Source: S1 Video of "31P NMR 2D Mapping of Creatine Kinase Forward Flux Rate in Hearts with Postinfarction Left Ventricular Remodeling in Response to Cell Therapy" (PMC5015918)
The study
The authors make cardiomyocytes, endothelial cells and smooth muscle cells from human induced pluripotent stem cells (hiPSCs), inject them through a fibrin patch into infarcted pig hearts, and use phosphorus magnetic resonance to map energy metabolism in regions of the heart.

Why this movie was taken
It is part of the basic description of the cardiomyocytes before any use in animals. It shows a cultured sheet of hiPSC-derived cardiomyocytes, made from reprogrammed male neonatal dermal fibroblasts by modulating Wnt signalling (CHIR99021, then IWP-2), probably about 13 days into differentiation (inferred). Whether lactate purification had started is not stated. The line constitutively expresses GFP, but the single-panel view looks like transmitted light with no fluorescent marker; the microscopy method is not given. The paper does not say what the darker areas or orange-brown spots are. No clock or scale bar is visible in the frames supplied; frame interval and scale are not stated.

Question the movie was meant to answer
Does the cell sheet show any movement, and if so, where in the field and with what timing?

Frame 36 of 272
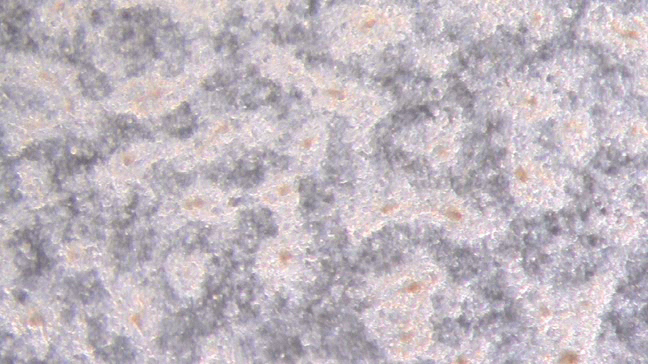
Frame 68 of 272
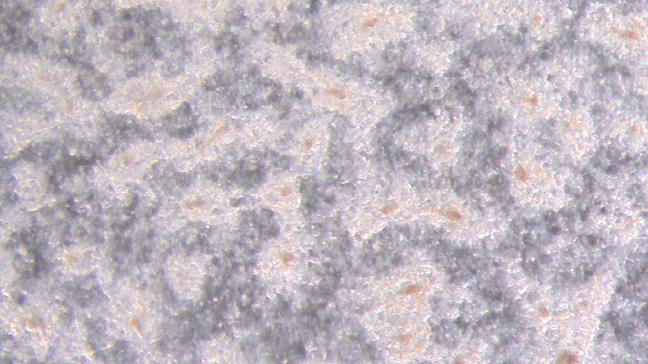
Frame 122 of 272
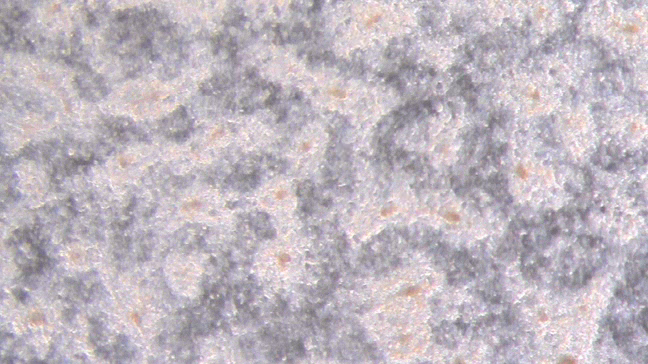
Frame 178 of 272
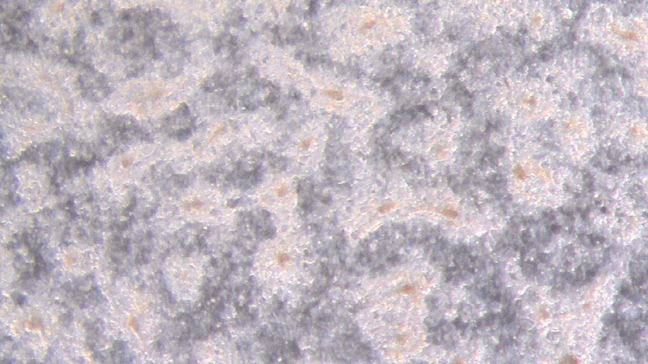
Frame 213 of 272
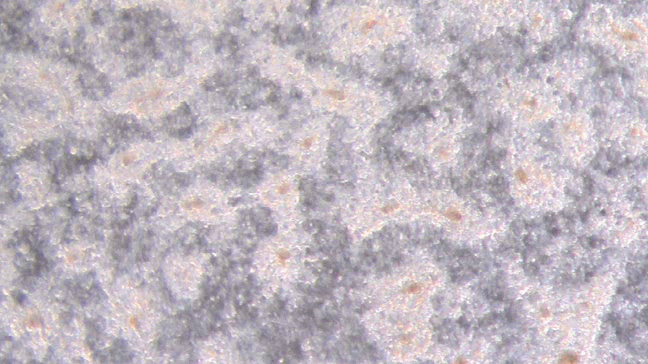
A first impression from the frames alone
One beat is disturbed on the left while the upper right keeps its rhythm. Notes: near frames 125-135 the left edge stretches before the main wave arrives and the local order runs upward from the lower left. Tissue left of centre then makes little more than half its usual excursion, and by frames 178-213 the normal order returns. Inference: this resembles an early local excitation meeting the main wave, so already activated tissue cannot respond fully, or a single partial conduction block. A local rhythm fault confined to part of one sheet bears on the uniformity of cells meant for transplantation. It is a single event.

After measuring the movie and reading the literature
One heartbeat wave runs backwards on the left
In one sheet of lab-grown human heart cells the upper right beats regularly, but in one of seven tracked beats the left edge moves early and in the reverse order, while the lower part varies from beat to beat throughout the movie.

The strongest tests cannot be run: there is no calcium or voltage record, no second culture, and the waves leave the field. One control also went against a strong reading, as set out below.

The sheet beats as a travelling wave. Local stretch, which is blind to movement of the dish, shows a front entering at upper right every 35-36 frames, in 8 of 8 beats, and sweeping left and down.

The disturbance on the left is real. Left-edge intervals run 35, 36, 21, 48, 38, 35 frames: one early movement, then a long gap. The edge moves from top to bottom in 5 of 7 beats, from bottom to top in one (frames 117-150), and in no consistent order in the next. Tissue left of centre moves 2.8 pixels in that beat and 3.0 in the next, against about 5.1 in the other five. Yet its local strain is normal in the early beat and reduced only in the next, so the first shortfall may come from opposing waves pulling against each other, not from cells unable to respond.

The left is not alone. A pattern locked to the upper-right rhythm explains 93% of strain variance in the upper half and 49% in the lower half. The bottom strip moves from left to right, against the main wave, in 5 of 7 beats, with 2 unreadable. Snapshots show the wave failing to take in bottom right, its free end swinging round and spreading into that tissue, twice clearly (frames 24-47 and 205-225). Lower-left strain stays high until the upward wave starts, which suits a wave turning back better than a fresh focus.

A phase map puts one same-sign pivot in the lower field in 252-260 of 272 frames, by three flow methods. A plain wave with noise does not do this. But a simulated regular wave in an elastic sheet with patchy contraction does make long-lived pivots, and averaging the beats leaves part of the real one. So the pivot is not proof. What a fixed mechanical pattern does not explain is that the order changes between beats.

My reading, at about 55%, is a broken wave that turns back, meeting the regular wave on the left in one beat. A focus just below the field is the main rival. Both are inferred from mechanics, and contraction order can differ from electrical order.

The paper mentions only contraction. Meandering spiral waves in human iPSC sheets have been filmed by motion imaging under a drug (PMC5715012); this is at most a new instance, in one field of one culture.

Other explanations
1. Early beat from a separate focus at or just outside the lower left (first reader's idea), about 20%. For: about 14 frames early, a 21/48 interval pair, a meeting with the main wave. Against: no quiet gap at lower left before it; similar left-to-right activation at the bottom in other beats. Not excluded, as the field ends there.

2. A second, slower pacemaker below the field, about 12%. For: longer, irregular corner intervals 37,36,57,45,42. Against: snapshots show the end of the main wave itself turning.

3. Mechanical pull or patchy contraction alone, about 10%. For: it makes long-lived pivots in my control, and multiphasic motion on rigid dishes is published with identical action potentials (PMC9299844). Against: a fixed pattern should repeat every beat; the left order reverses in 1 of 7.

4. Single partial conduction block with nothing else, about 2%: it does not give a backward wave.

5. Shift, focus or video artefact, about 1%: strain is shift-free, upper field unaffected.

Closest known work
Nearest: PMC5715012 (passages opened). Motion-vector video of human iPSC cardiac tissue sheets shows spiral-wave re-entry with anchored and meandering centres. Same: label-free motion, human iPSC cells, wandering centre. Differs: 3D sheets, IKr blocker, fast tachyarrhythmia. Left as new here: only an instance in a sheet with no drug mentioned, beside a regular wave of about 1.2 s (assuming 30 frames/s).

PMC4452796 (passages opened): spontaneous re-entry without drug in neonatal rat monolayers on glass. Differs in species and calcium imaging.

PMC7210299 (passages opened): hiPSC cardiomyocyte layers with wavefront instabilities and possible re-entry at high stimulation rates; cites Kadota's re-entrant model in human stem-cell sheets (not found in the open set, not read).

PMC7511828 (passages opened): contraction order need not match electrical order in hiPSC sheets; central region may be passively stretched. A caution.

PMC9299844 (passages opened): multiphasic contraction on rigid dishes; mechanical rival.

PMC7070090 (abstract only): spontaneous re-entrant waves in hiPSC-CM rings.

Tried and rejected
Whole-field shift, focus and duplicate frames as cause. Tracking noise as source of pivots: planar wave plus noise gives 0-15 pivot points, and slowed lower-field waves 0-9, against 332. NOT rejected: elastic coupling, which gives 532-2546 points and tracks up to 212 frames and 1037-1671 points in a simpler version. Scattered weak pivots near the upper left border were set aside. Withdrawn from the first draft: 'next beat mostly reversed' and the use of the pivot as near-proof. One full-resolution run timed out. Strain sign was not used to assign contraction or relaxation.

